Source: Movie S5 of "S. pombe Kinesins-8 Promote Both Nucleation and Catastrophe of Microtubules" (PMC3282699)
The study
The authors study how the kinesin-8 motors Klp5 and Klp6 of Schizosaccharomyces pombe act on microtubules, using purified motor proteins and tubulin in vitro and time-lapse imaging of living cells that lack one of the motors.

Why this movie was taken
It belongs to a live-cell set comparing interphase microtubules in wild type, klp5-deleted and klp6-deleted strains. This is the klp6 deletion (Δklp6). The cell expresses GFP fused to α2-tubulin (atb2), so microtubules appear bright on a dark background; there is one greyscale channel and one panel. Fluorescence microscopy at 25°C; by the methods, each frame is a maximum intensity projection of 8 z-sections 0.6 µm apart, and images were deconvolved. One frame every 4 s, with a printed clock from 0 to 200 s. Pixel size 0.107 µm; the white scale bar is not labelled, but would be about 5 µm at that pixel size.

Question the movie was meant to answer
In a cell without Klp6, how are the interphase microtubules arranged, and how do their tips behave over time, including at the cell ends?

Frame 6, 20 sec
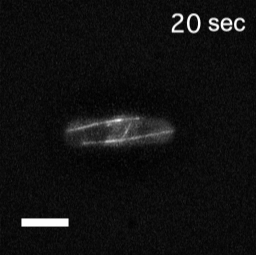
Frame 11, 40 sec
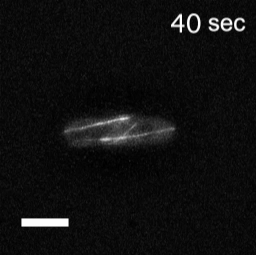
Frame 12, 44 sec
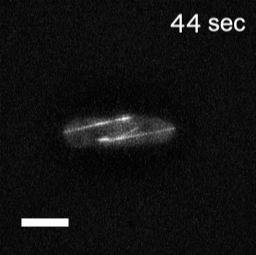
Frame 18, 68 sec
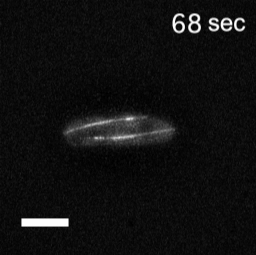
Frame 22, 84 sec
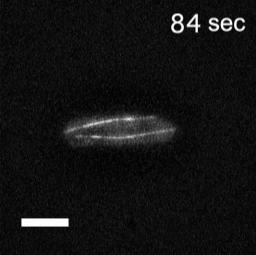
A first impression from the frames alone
The longest-dwelling plus end appears to keep growing, slows when the bundle is wedged at both ends, and speeds up on release. Seen: the lower bundle's tip stays at one cell end from about 20 s onward while its bright segments move away from that end. The notes put this at about 1.0-1.3 um/min before the opposite end is occupied, 0.2-0.6 um/min while the bundle spans the cell and bends, and 2.5-2.9 um/min after the opposite arm loses polymer. Known: drift of tubulin banding away from an occupied end has been used to report growth against the cortex (PMC6216294). Inference: long dwell without Klp6 may be load-slowed growth rather than a paused tip, and one bundle reads out an in vivo force-velocity response. The fast final phase also includes elastic straightening, so it overstates growth.

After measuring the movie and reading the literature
Microtubule keeps growing while jammed against cell end
In one yeast cell lacking the motor Klp6, a microtubule bundle pressed against a cell end appears to keep adding length there for about three minutes, and most of its apparent slowing and speeding up comes from the bundle bending and straightening.

First, what is missing. The claim needs a marker of the growing tip, bundle length in three dimensions, and more than one wedge-and-release event. This file has none: it is one bundle, one event, in maximum projection. One test that could be run, the rate next to the held tip on release, came out against the claimed speed-up.

The first reader saw a bundle in a klp6-deleted cell whose right tip stays at the cell end while its bands move away quickly, then slowly while both ends are jammed, then quickly again, and read this as growth slowed by load.

The movement is real. Measured along the curve from the held tip, bands within 0.9-3.2 um of it move away in 5 of 5 time blocks, each better than 60 shuffled frame orders; 18 of 20 window-block pairs pass. Outline and tip shift by only a few pixels. Continued assembly at the held end is the simplest reading, but it is inferred.

The three speeds are mostly geometry. Along the axis the outermost band moves at 1.3-1.6 um/min, then about 0.4-0.55, then up to 3.9 on release. Along the curve the rates are 1.46, 1.48 and 2.12, while the bundle gains about 0.8 um of arc over its chord and then loses part of it. New length goes into the buckle.

Evidence the other way: the wedged phase splits into 1.68 and then 1.25 um/min before the 2.12, and a constant 1.60 um/min, though never more than 0.27 um off, has p about 0.04 with post hoc breaks. But near the tip the release rate is 1.3, not 2.0, so the fast phase is not seen where growth occurs. Near-tip rates fall from 2.2 to 1.3 over the movie, which would fit slowing after contact without recovery. A hidden depth bulge of 0.7-0.9 um could explain the far-band pattern.

Other movies neither repeat the sequence (0 of 3) nor settle tip growth. S6 and wild-type S3 show drift of about 0.8-1.0 um/min in outer windows, but the near-tip windows are inconsistent or zero. No dependence on Klp6 is shown.

The source paper says growth roughly halves at cell ends, citing earlier work, plots dwell time and bundle number (Fig. 7) and draws overgrowth in a model (Fig. 8). PMC6216294 already uses banding to show continued growth into the cortex; PMC10173738 reports similar contact growth without kinesin-8 and models buckling before stall. What is left is one more example, with bending corrected.

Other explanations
(1) Load-slowed growth that recovers on release. FOR: far-band contour rates 1.68, 1.25, 2.12. AGAINST: one event, post hoc breaks, and no recovery in the near-tip window (1.5 to 1.3), where growth should show most directly. About 0.12.
(2) Slowing with dwell time, without recovery. FOR: near-tip rates 2.2, 1.7, 1.4, 1.5, 1.3, in line with the source's statement that growth slows at the end. AGAINST: short windows, no error estimate per rate, and far bands do not decline. About 0.35; compatible with the main explanation.
(3) Hidden bending in depth as the cause of the far-band rates. A depth bulge of 0.7-0.9 um over 8 um hides 0.15-0.25 um. FOR: far bands outrun near bands on release. It cannot be tested in a maximum projection. About 0.5 as a contributor.
(4) Sliding or exchange of partner microtubules. FOR: a microtubule merges around frames 13-21 and bright edges there move the other way; the 3.2-6.0 um window fails twice; near and far rates differ on release. AGAINST: near-tip bands move in every block. About 0.12 as main cause.
(5) Paused tip with a sliding bundle: under 0.05; the tip shifts a few pixels, bands move 3.7 um.
(6) Drift: outline shift only 1-3 px.

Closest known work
Nearest: PMC6216294 (opened). Its Fig. 1 legend says banding on microtubules 'illustrates the force exerted on the MT by continued growth into the cell cortex'; dwell is longer without Klp5/Klp6. Same: band drift as readout of growth at the cortex. Differs: those kymographs are control and mcp1 deletion, and growth speed was measured away from the cortex.
PMC10173738 (opened): growth velocity during contact is similar in wild type, klp5-klp6 and mcp1 deletions; model in which microtubules buckle before growth stalls. Same: growth during dwell without kinesin-8. Differs: population values, not one bundle through wedging and release.
PMC3282699 (opened): states slowing at cell ends, does not measure it here.
PMC4154295 (abstract only): mtr1 deletion lengthens dwell. Tischer 2009 and Foethke 2009 are cited in PMC10173738 but were not returned by title search and not read.
Left as new: one Klp6-lacking bundle followed through wedging, buckling and release with contour-corrected rates.

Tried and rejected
Axial band speeds alone: mix growth with bending. Pairwise registration of the 1-6 um window: noisy, with a jump at frames 42-43; replaced by the shuffle-tested search of a check. Free left tip and upper right tip as an unloaded growth reference: the threshold tracker failed, so no free-growth rate is claimed. S3 and S6 kymographs: wrong branch in some wild-type frames and overlapping microtubules in S6. Tests that cannot be run here: a tip marker, depth-resolved bundle length, laser cutting, repeated wedge events.

